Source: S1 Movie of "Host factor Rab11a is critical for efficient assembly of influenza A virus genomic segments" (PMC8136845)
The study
The authors made a reporter influenza A virus (PR8 strain) whose nucleoprotein, NP, carries a small tetracysteine tag (NP-Tc). They use it to follow viral ribonucleoprotein complexes (vRNPs: genome RNA segments coated with NP) in human lung epithelial A549 cells, and test what Rab11a, a protein of recycling endosomes, does in infection.

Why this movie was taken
To try the tag in live cells. A549 cells expressing mCherry-Rab11a were infected with NP-Tc virus (MOI 3) and stained at 16 h post-infection. Green: FlAsH, a dye that fluoresces on binding the tag (NP-Tc) and is prone to photobleaching. Red: mCherry-Rab11a. Blue: nuclei. Single panel, widefield, 63x objective. White arrows were added by the authors. Timing is unsure: the caption says every 20 s for 30 min; the methods say every 15 s, 80 frames, about 20 min, which matches the file's 80 frames. Field about 40.5 µm wide (45 nm pixels); scale bar length not stated; no clock printed.

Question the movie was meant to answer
How do the NP-Tc and Rab11a signals behave over time, alone and relative to each other, in a living infected cell?

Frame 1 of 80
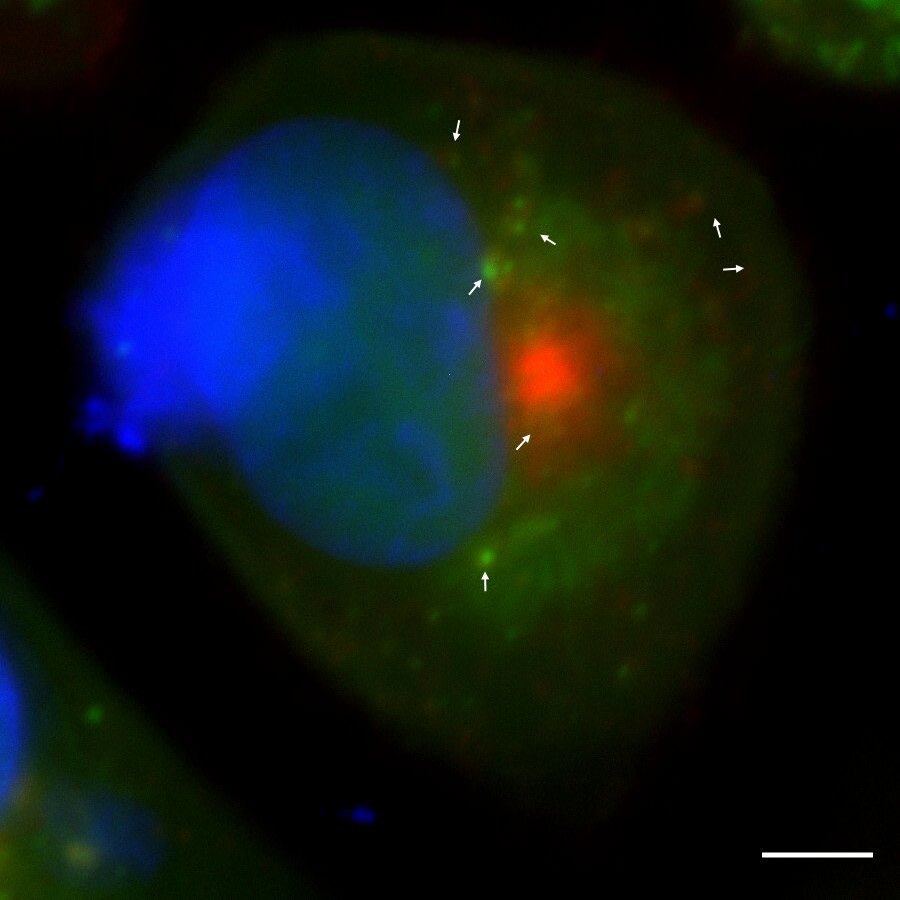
This A549 lung epithelial cell is about 16 h into influenza infection, when viral genomes made in the nucleus are normally exported as vRNPs and carried toward the plasma membrane for packaging into budding virions. From other work, vRNPs leave the nucleus through the CRM1 pathway, and their PB2 polymerase subunit engages active, GTP-bound Rab11a (PMC8906434, PMC3120830). Rab11a normally directs recycling membranes from a hub near the centrosome to the cell surface, using microtubule and actin motors. Whether vRNPs ride discrete vesicles, modified ER membranes or liquid-like condensates is debated; the movie asks how NP and Rab11a foci move, meet and part.

Here NP-Tc fills both compartments: the signal over the nucleus is at least as strong as over most of the cytoplasm, with large round darker patches that are probably nucleoli. Much NP is therefore probably still nuclear, although widefield blur from above and below contributes. The cytoplasm holds a textured haze around the Rab11a side of the nucleus and scattered puncta, several against the nuclear envelope. The puncta are probably vRNP clusters, but the tag also reports free NP, and FlAsH can bind other cysteine-rich proteins. Rab11a keeps a compact hub beside the nucleus, probably pericentriolar, plus faint peripheral spots and one elongated structure near the cell margin, where NP is still weak. Widefield overlap cannot prove attachment. The intense DNA stain over one side of the nucleus is probably an overlying dead cell or debris. One frame cannot show motion.

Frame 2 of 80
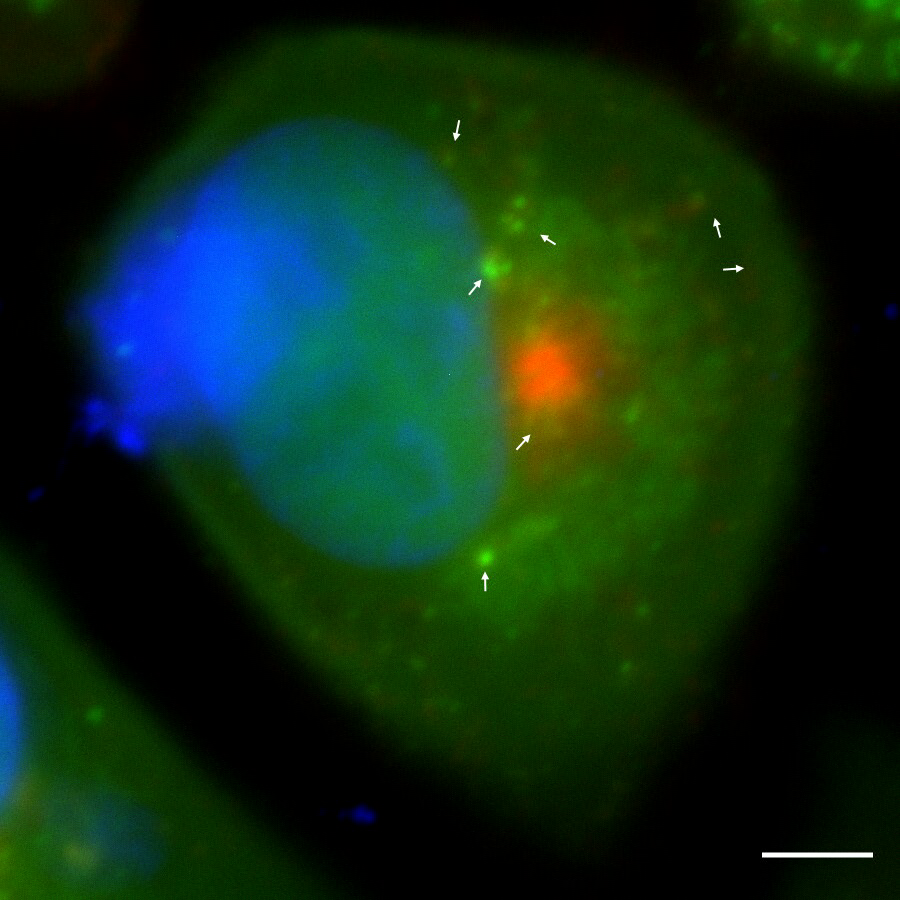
Most vRNP-like NP foci stay close to where they were over this 15-20 s interval, as if tethered or confined. The spot below the nucleus barely moves, and two spots in the lower cytoplasm shift only about 0.2 µm. In other infected cells, vRNPs on microtubules run at about 1.5 µm per second for a mean of about 2.7 µm, with pauses between runs (PMC3120830). These foci show no net long-range transport, but a run lasting about two seconds fits entirely between frames and could be missed. At the nuclear edge, the bright NP focus and its close neighbour now look nearly joined. They could be docking or fusing, but a small focus shift or the brighter signal could do the same.

The Rab11a hub holds its place, shape and brightness, so the recycling compartment stays intact. NP-Tc rises 1.6- to 2.3-fold at once over nucleus, cytoplasm and a neighbouring cell, far too fast for new NP synthesis. Rab11a and DNA signals do not change, so the cause is confined to NP-Tc detection: FlAsH brightening or a detector or display change in that channel.

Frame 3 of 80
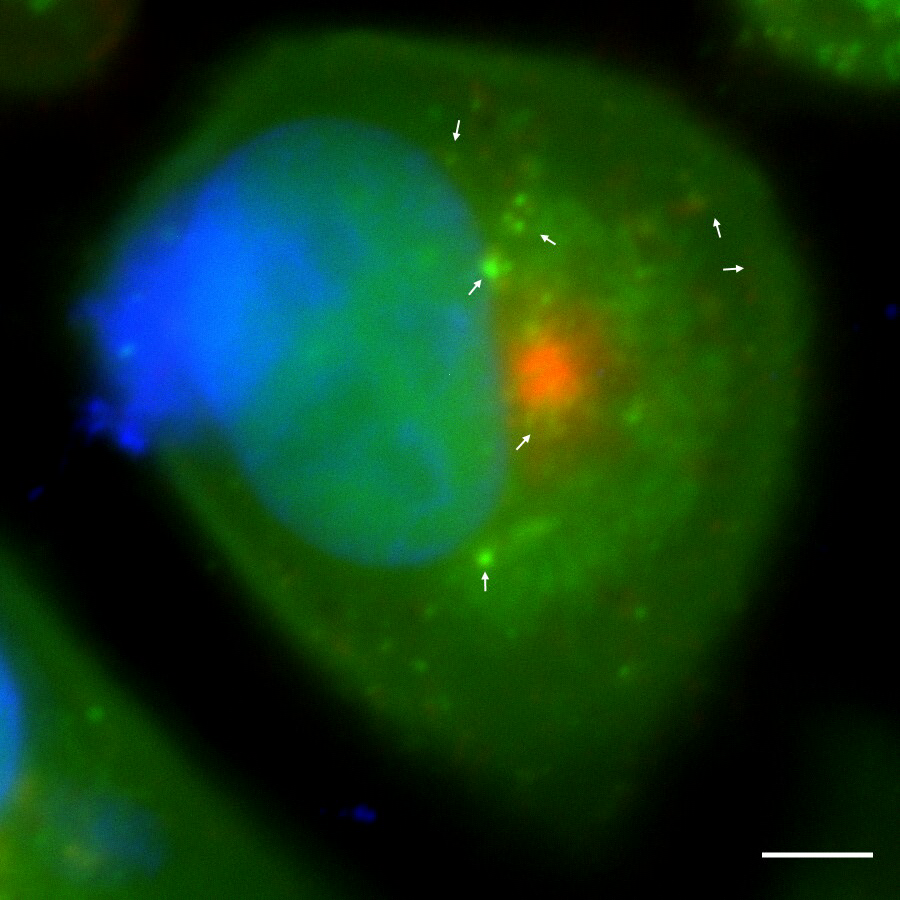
The vRNP-like NP foci remain confined over a second 15-20 s interval. The bright focus at the nuclear envelope keeps its place and now looks more compact, but its neighbour is still a separate shoulder at the same spacing. That weakens the fusion I raised in the last note: these look like two clusters held side by side, and a slight focus shift could explain the tighter look. The small trio just above also keeps its arrangement, as expected if its members share a tether or membrane site, though this movie cannot identify it.

In the lower cytoplasm, two neighbouring foci shift together by about 0.2 µm while the perinuclear foci stay put, so stage drift is unlikely. The shared direction hints at local cytoplasmic or membrane movement rather than independent motor runs, although the step is near the measurement limit.

NP-Tc keeps rising by about a fifth to a quarter over nucleus, cytoplasm and a neighbouring cell alike, a smaller step than the last. Such a decelerating rise fits gradual FlAsH brightening better than a single change of display. The Rab11a hub is unchanged, and the NP spots around its edge neither clearly enter nor leave it.

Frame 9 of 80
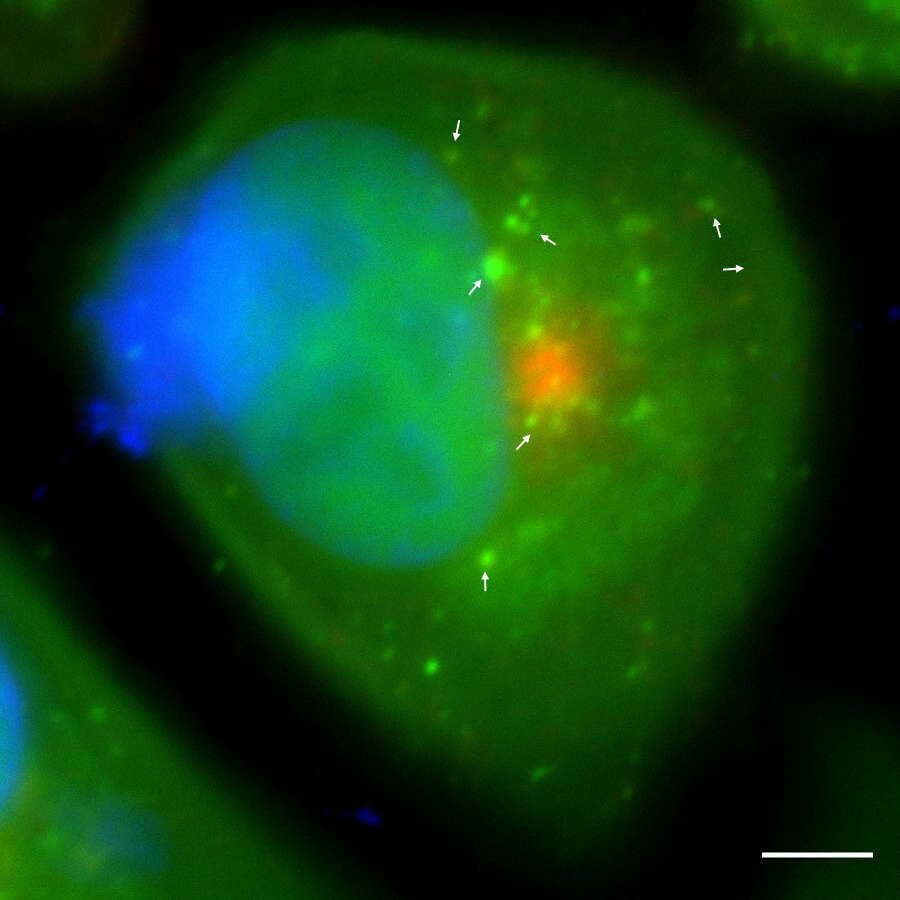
The vRNP-like NP foci are still mostly confined after another 90-120 s while many of them build up in place. The trio by the nucleus keeps its arrangement, and the focus at the nuclear envelope stays put. Foci in the lower cytoplasm creep about 0.5 µm in a shared direction, beyond the roughly 0.2 µm that nucleus, hub and debris shift together. That averages about 5 nm per second, far below a sustained motor run, and fits slow local flow or carriage on drifting membrane better, though unseen back-and-forth runs remain possible.

The diffuse NP-Tc signal climbs only about another fifth and levels off by frame 7, but isolated foci near the hub and in the lower cytoplasm gain three- to fourfold without becoming narrower. Rab11a puncta and the nuclear outline do not sharpen, so a focal shift is unlikely to explain most of the gain; recruitment of NP, or of FlAsH to NP already there, fits better. The envelope focus is clipped at maximum brightness, so its apparent growth cannot be sized. Near the cell margin, an NP focus strengthens along the elongated Rab11a structure, which was bright when NP there was weak.

The Rab11a hub persists, with NP spots appearing at its edge. They may sit on recycling membranes or just above or below them; no NP focus is clearly seen travelling into or out of the hub.

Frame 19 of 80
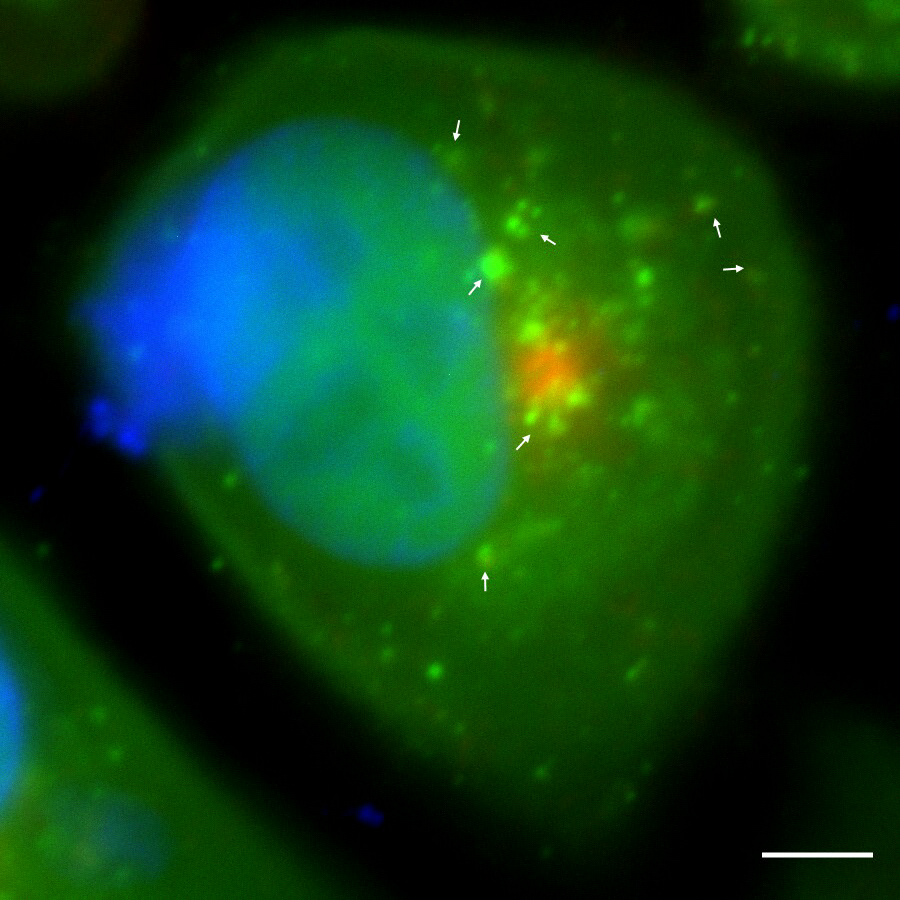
NP-Tc is becoming more concentrated in foci around the Rab11a hub. Over another 150-200 s, these clusters form a partial ring about 1.5-2.5 µm from the brightest point of the Rab11a core. The lower-left cluster gains about a third, most of it in the first two intervals, but its lower-right neighbour nearly doubles within two 15-20 s intervals (frames 13-15), a step that looks like a local arrival or merging. Their signal partly overlaps Rab11a, as expected if vRNPs gather on or beside recycling membranes. None is seen arriving by a long run, although one shorter than an interval would be missed. Diffuse NP-Tc has begun to fall by about 10%, probably through FlAsH bleaching, and Rab11a spots and the nuclear outline keep their sharpness, so neither brighter dye overall nor a focus shift explains the gain well.

The response is not uniform: the focus below the nucleus fades and blurs, through dispersal, bleaching or leaving the focal plane. The trio shifts slightly but stays together, and the envelope focus keeps its place. Near the cell margin, the NP focus on the elongated Rab11a structure roughly doubles its contrast in place. Foci in the lower cytoplasm now move only about 0.2 µm and no longer share a direction, which weakens my sustained-flow reading and favours confined wandering.

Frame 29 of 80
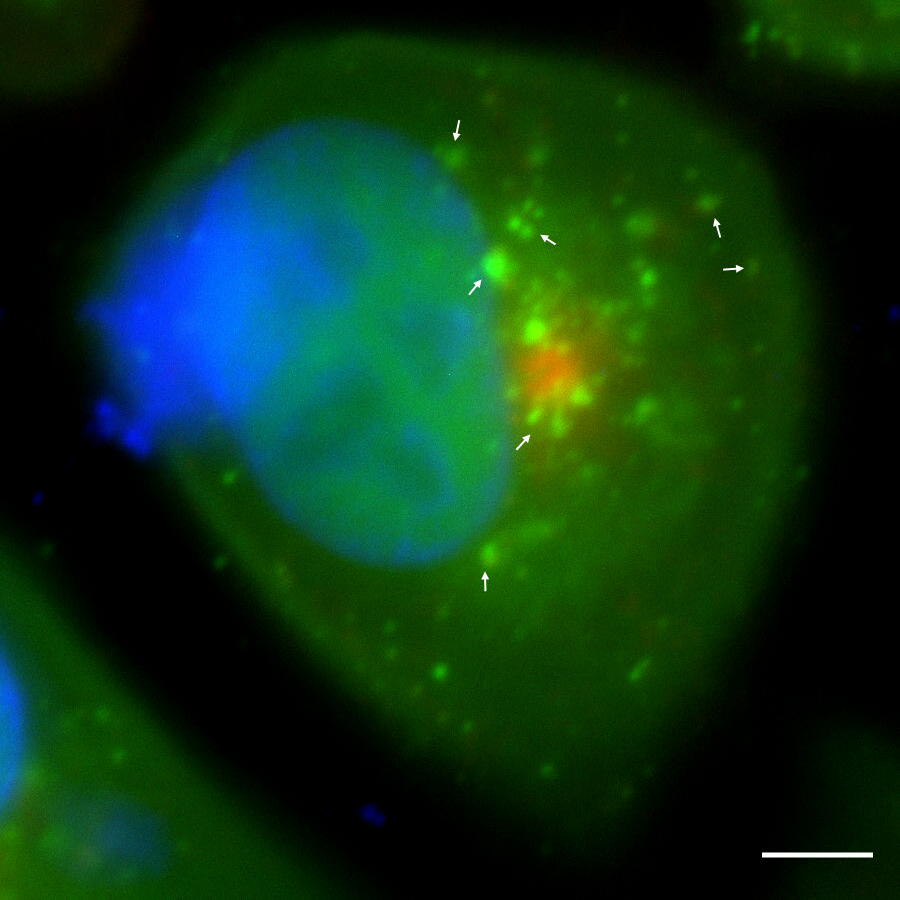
The NP foci around the Rab11a hub hold their positions over another 150-200 s, so this ring is a stable arrangement rather than a brief crossing of moving particles. The cluster on the hub's upper edge becomes rounder and more distinct, while the lower-edge clusters keep their spacing around the Rab11a core. No NP focus visibly crosses into the core, so vRNPs probably sit beside or on the rim of recycling membranes.

Near the cell margin, a small NP focus and an overlapping Rab11a spot creep together along the margin, about 0.4-0.6 µm in the same direction, while other NP foci nearby do not. Moving as a pair is stronger support for a shared carrier than overlap alone. At 2-4 nm per second on average, however, this is far too slow for a sustained motor run and could be carriage on drifting membrane.

The group above the envelope focus rearranges: its foci separate into about four spots less than 1 µm apart, as loosely linked clusters might. The focus below the nucleus brightens again, so its earlier fading was probably a change in depth rather than dispersal or bleaching. After subtracting a shared shift of roughly 0.15 µm, foci in the lower cytoplasm move only about 0.1-0.2 µm, which still fits confinement. The diffuse NP-Tc haze dims by another tenth or so while many foci persist. Bleaching could cause this; recruitment of soluble NP into foci is possible but unproven.

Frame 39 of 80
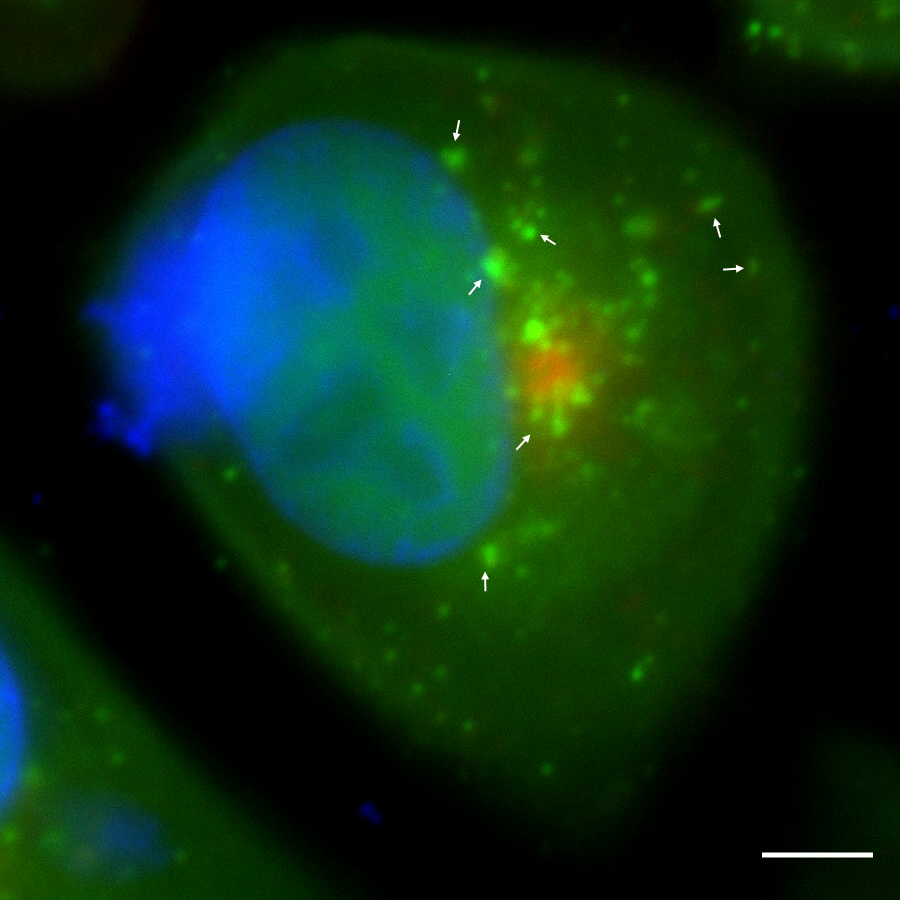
The perinuclear NP arrangement persists over another 150-200 s while single clusters change independently, so the hub seems to hold vRNP-like material rather than quickly pass it outward. The ring still surrounds the Rab11a core, which keeps its place as its signal slowly fades. Its lower-left cluster loses over a third of its contrast within two 15-20 s intervals (frames 33-35), whereas the lower middle and lower-right clusters hold and the upper one strengthens slightly. Bleaching alone would not pick out one cluster; break-up, exchange with a neighbour, a quick run or a local depth change could. The group above the envelope focus changes from about four separate spots to one dominant spot with fainter companions. Merging, exchange of material or a change in depth could produce this.

Near the cell margin, an elongated NP focus overlaps a Rab11a structure that extends beyond it at one end. This pairing would fit vRNPs on a recycling membrane, though widefield overlap cannot establish it. A bright focus in the lower cytoplasm fades almost in place, and no departure run is visible.

The NP-Tc haze dims over nucleus, cytoplasm and a neighbouring cell alike, which favours FlAsH bleaching over the recruitment of soluble NP I raised earlier.

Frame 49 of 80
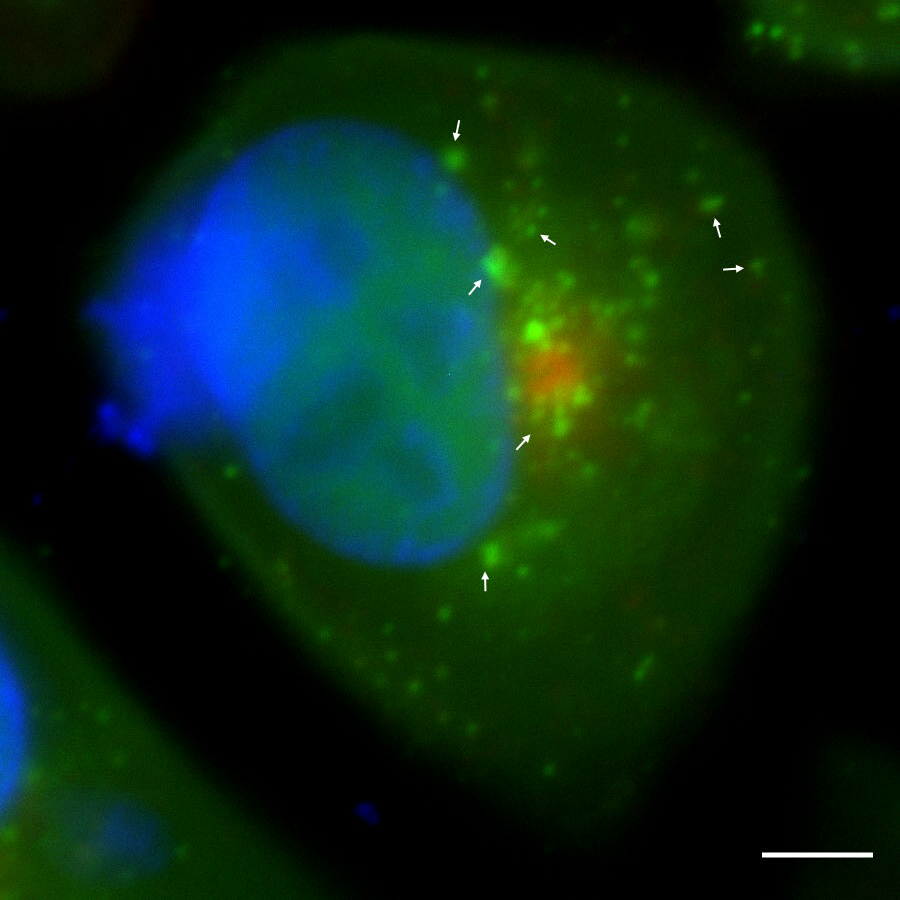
The perinuclear NP store stays in place, but clusters elsewhere lose material quickly. In the group above the envelope focus, the dominant spot first brightens further, then loses about two thirds of its contrast within a single 15-20 s interval (frames 41-42), leaving several weak foci. The envelope focus and hub ring show no matching drop, so FlAsH bleaching or a whole-cell focus shift is unlikely. No comparably bright new focus appears elsewhere in the cell, only a weak gain about 0.6 µm away. That fits break-up into small clusters or a local change in depth better than a sideways run, though the movie cannot decide. Any merging I raised in the last note was therefore short-lived.

The elongated lower-cytoplasm focus shifts only about 0.2-0.3 µm, but it halves in contrast over about three intervals (frames 46-49), a second local loss without visible departure. The hub's upper cluster meanwhile gains about a fifth as the haze falls, but no track links it to the lost spots, so delivery there is only a guess.

Near the cell margin, the elongated NP focus keeps weak Rab11a signal at one end, making chance overlap less likely, though not proving attachment. Confined movement still dominates, with occasional fast losses.

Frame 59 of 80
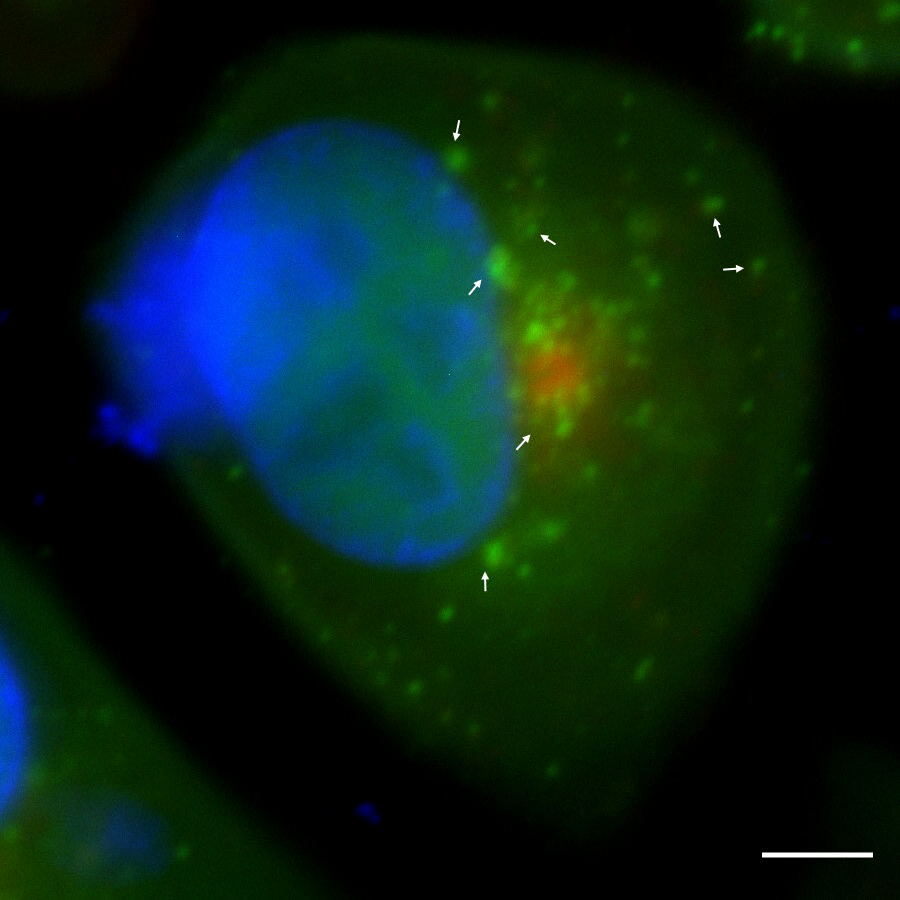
The NP store around the Rab11a hub changes cluster by cluster without being visibly shipped out. The compact cluster on the hub's upper edge first brightens to a peak near frame 53, although diffuse NP-Tc is fading, then loses about a third by frame 59 and remains the brightest focus there or nearly so. The lower-right cluster drops about 40% within one 15-20 s interval (frames 55-56) and does not recover, while the lower middle cluster beside it holds. FlAsH bleaching lowers everything slowly, but it cannot cause such uneven, abrupt changes, so loss or redistribution of material or a local change in depth is likely. No NP focus is seen leaving the hub. The Rab11a core keeps its place, so the recycling compartment remains while its NP clusters turn over.

The group above the envelope focus stays weak after its earlier sudden loss, which makes a momentary depth flicker less likely. The focus below the nucleus holds its brightness. Near the cell margin, the NP focus becomes rounder but keeps weak Rab11a signal on the same side, prolonging that pairing. Foci in the lower cytoplasm move only about 0.1 µm, little more than the background drift, so most vRNP-like material remains confined.

